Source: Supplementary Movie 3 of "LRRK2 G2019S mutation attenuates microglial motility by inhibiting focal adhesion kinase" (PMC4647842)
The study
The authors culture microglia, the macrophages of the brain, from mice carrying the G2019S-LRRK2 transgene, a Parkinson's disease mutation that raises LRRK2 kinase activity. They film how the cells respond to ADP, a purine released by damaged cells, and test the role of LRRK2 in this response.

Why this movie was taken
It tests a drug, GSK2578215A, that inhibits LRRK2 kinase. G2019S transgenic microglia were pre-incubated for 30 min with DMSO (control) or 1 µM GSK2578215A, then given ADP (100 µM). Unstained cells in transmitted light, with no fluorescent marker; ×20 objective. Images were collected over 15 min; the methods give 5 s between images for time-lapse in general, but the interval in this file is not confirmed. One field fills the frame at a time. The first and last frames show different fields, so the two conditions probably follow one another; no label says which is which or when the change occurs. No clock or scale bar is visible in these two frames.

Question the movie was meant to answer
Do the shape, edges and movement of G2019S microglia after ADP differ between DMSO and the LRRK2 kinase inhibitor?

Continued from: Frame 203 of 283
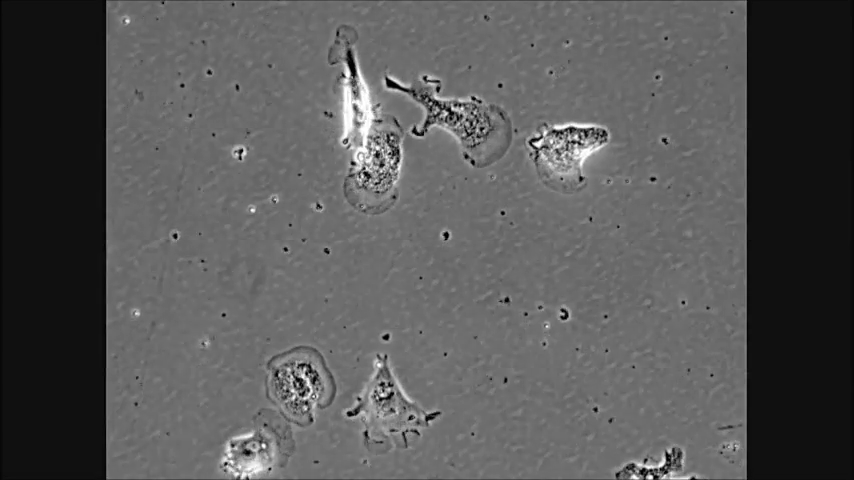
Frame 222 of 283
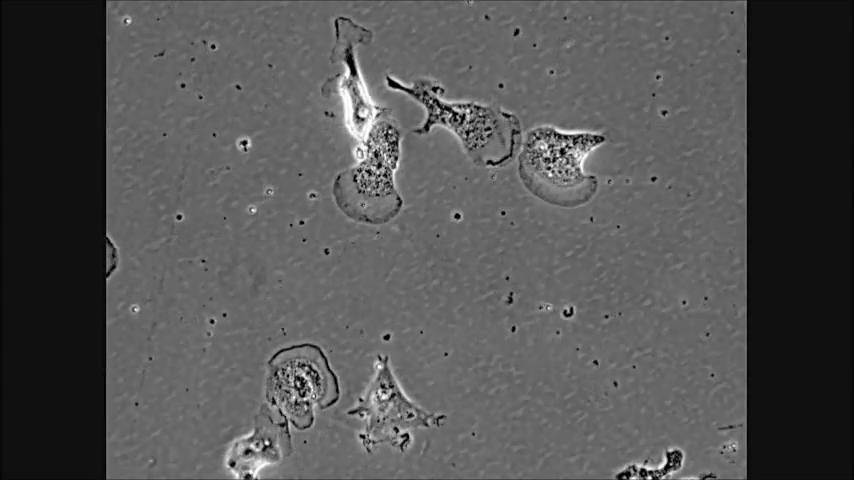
Several inhibitor-treated microglia are now becoming polarised: one front keeps spreading while the rest of the margin smooths or pulls in, probably as branched actin and adhesions concentrate there and cortical tension holds the other sides. The isolated upper cell shows this best. It loses the dark folds on its blunt side between frames 209 and 213, then carries one smooth crescent around its side and base. Its granular cytoplasm spreads into the space behind, an early sign of the body following. The polygonal cell enlarges its basal crescent while its upper fan shrinks.

The right-armed cell's front still advances slightly, but from about frame 213 it folds into dark ruffles as the isolated cell's edge approaches; contact inhibition is possible but unproven. The round cell's sheet also creases where it meets the small cell beside the triangular one. The left-armed cell widens its tip into a fan, while the triangular cell's basal sheet gives way to short branched processes.

The oldest crescents now roughly match the lifetime of the control spindle's sheet, and two are still growing. They are younger than the tongue the control's elongated cell kept extending, so persistence alone does not yet separate the conditions. What differs is that these fronts are broad and smooth in several cells at once.

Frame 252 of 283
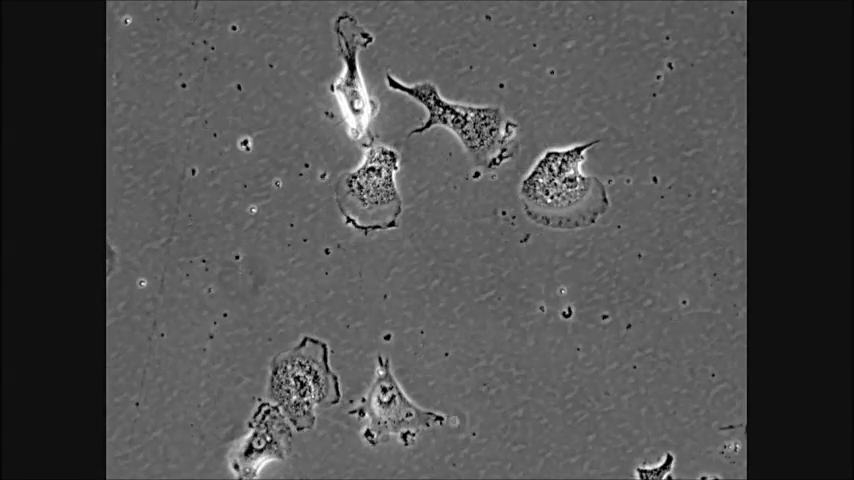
Two inhibitor-treated microglia now turn polarity into net movement: their bodies follow their fronts as their rears let go. The isolated upper cell keeps its broad crescent advancing while its opposite margin draws in, leaving a thin pointed tail, and its granular body moves into the space behind the sheet. The polygonal cell pulls its upper end out from beside the left-armed cell, mostly between frames 232 and 242, and shortens toward its basal front. This probably reflects actin pushing at a gripped front while myosin contraction and adhesion release bring up the rear, the coupling missing in the controls.

Persistence is still uneven. The polygonal cell's front folds into a dark ruffle from about frame 232, and the left-armed cell's tip fan crumples. The right-armed cell's front collapses even as its neighbour moves away, so continuing contact cannot be the whole explanation. LRRK2 inhibition therefore seems to favour movement in some cells without stopping lamellae from folding, and fading ADP drive may now add to the folding.

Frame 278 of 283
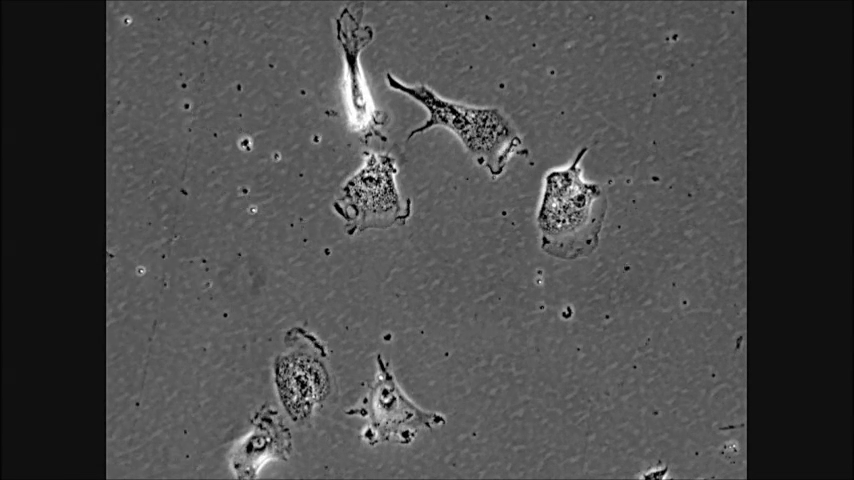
The inhibitor-treated microglia now differ sharply: one keeps migrating while most fold up their fronts in place. The isolated upper cell holds its smooth crescent and advances it steadily, while its left margin and pointed tail draw in and its granular body follows, now displaced by nearly one starting cell diameter. This is sustained front-rear coupling, probably gripped actin protrusion at the front with contraction and adhesion release behind. Its front has lasted about as long as the tongue seen on the control's elongated cell, but it is about twice as wide and, unlike that tongue, it takes the body with it.

The polygonal cell's upper end pulls further from the left-armed cell, but its base gains no ground, so it is shortening more than travelling. Its front reorganises instead, with folds moving to the two corners and leaving a thin edge between them by about frame 274. The right-armed cell keeps remaking ruffles with its long arm anchored, and the small cell beside the triangular one withdraws its side sheet and becomes oval.

LRRK2 inhibition is thus compatible with lasting grip and movement, but not in every cell; one field per condition cannot exclude cell-to-cell variation.

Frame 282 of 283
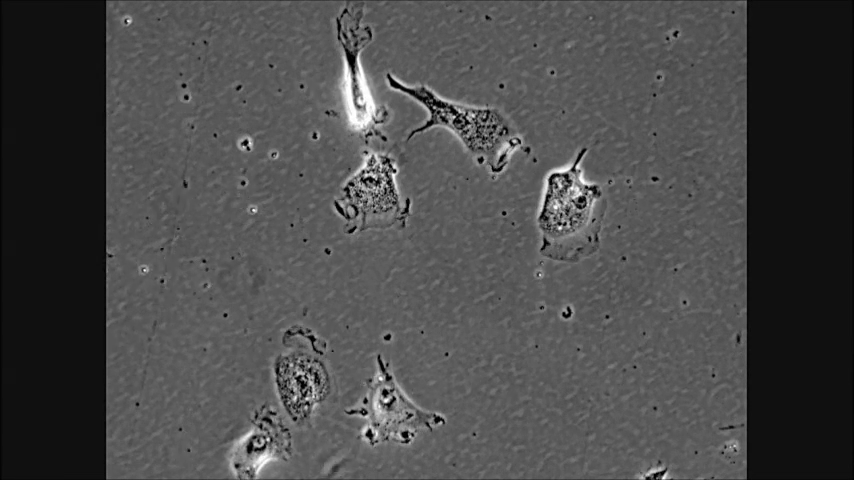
The inhibitor-treated microglia keep remodelling their fronts to the end, and only the isolated upper cell still holds a broad, flat sheet. Its smooth crescent becomes squarer as the left corner fills in and the margin edges slightly forward. Actin is probably still pushing against a gripped edge, but unevenly along it, while the body and tail barely move over so short an interval.

Elsewhere membrane is folding, not spreading. The right-armed cell compacts the ruffle at its broad end, the polygonal cell shifts the fold at its right corner while its base gains nothing, and the small cell beside the triangular one reshapes the wavy ruffle at its upper end. The triangular and left-armed cells stay anchored.

Overall, both conditions show edge activity consistent with an ADP response, and one control cell also sustained a narrow advancing sheet. Broad, smooth fronts shared by several cells, and a body that follows its front, appear only with GSK2578215A. This fits overactive LRRK2 limiting adhesion or polarity, though only one cell clearly moved and each condition has one field.

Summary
Microglia detect ADP through P2Y12, which drives ruffling and actin assembly with PI3K activity needed (PMC7769883) and Rac probably involved. To migrate, they must also grip at the front and release behind. Times are frame numbers because the interval is unconfirmed.

In the first field, labelled DMSO, a sudden brightening and shuffling of particles at frames 34–35 probably marks ADP addition. Most cells ruffled together from about 40. The upper spindle's thin sheet, broad by 75, collapsed by about 81 and was crumpled by 108. By 140 many cells were compact again, and bodies had shifted by at most about a fifth of a cell diameter. One exception, the elongated flat cell, extended a narrow sheet from about 46 until its front left the field near 128, without its body following.

A title card (frames 143–166) introduced the GSK2578215A-treated cells. They started without broad lamellae (167). A similar disturbance came near 179, they responded together from about 184, and many spread smooth-edged lamellae by 191–203. From 222 the isolated upper cell concentrated protrusion in one front. Its body then followed, so by 282 it had travelled roughly one starting cell diameter behind a lasting crescent. Most others folded their fronts or stayed anchored.

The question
Partly. Both conditions protrude about five or six frames after the probable ADP addition, so blocking LRRK2 kinase neither prevents the response nor is needed to start it. What differs is the outcome. Control edges are mostly ruffled, narrow or short-lived (frames 51–140), although one sheet lasts. Inhibited cells more often form broad, flat, smooth fronts (191–222), and one clearly migrates (252–282). Companion movies point the same way: several non-transgenic cells hold broad lamellae after ADP, whereas many G2019S cells end compact, and G2019S cells given another inhibitor, GW5074, spread wide sheets. This supports overactive LRRK2 limiting adhesion, polarity or their coupling to movement. However, migration here rests largely on one cell, the fields began with different cells, and each condition has one field. ADP addition is inferred, and without inhibitor alone, ADP dependence is not established.

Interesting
1. The round, poorly spread inhibitor-treated cell extends a sheet from about frame 186 and is partly flattened by 282, with nearly a third less bright area, whereas the control's compact cells mostly make narrow processes. LRRK2 activity may limit new adhesion. Confidence is low to moderate, with one cell. Test by imaging paxillin and phosphorylated FAK while measuring spread area.

2. The large flat control cell hardly responds beyond a slow, narrow sheet on one margin, which it keeps to the end, while its neighbours ruffle. Strong adhesion or low P2Y12 could explain this. The difference is clear, the cause uncertain. Test by calcium or Rac-biosensor imaging followed by P2Y12 staining of the same cells.

3. A lasting front is not enough for migration. The control's elongated cell extends its sheet for over 80 frames without moving, and the inhibited right-armed cell keeps its long arm anchored while folding its front (213–282), whereas the isolated cell advances and retracts its rear. Incomplete rear release may be what stalls the others. Confidence is moderate for the pattern, low for the mechanism. Test by cutting the arm with a laser, or by tracking adhesion disassembly and myosin there.

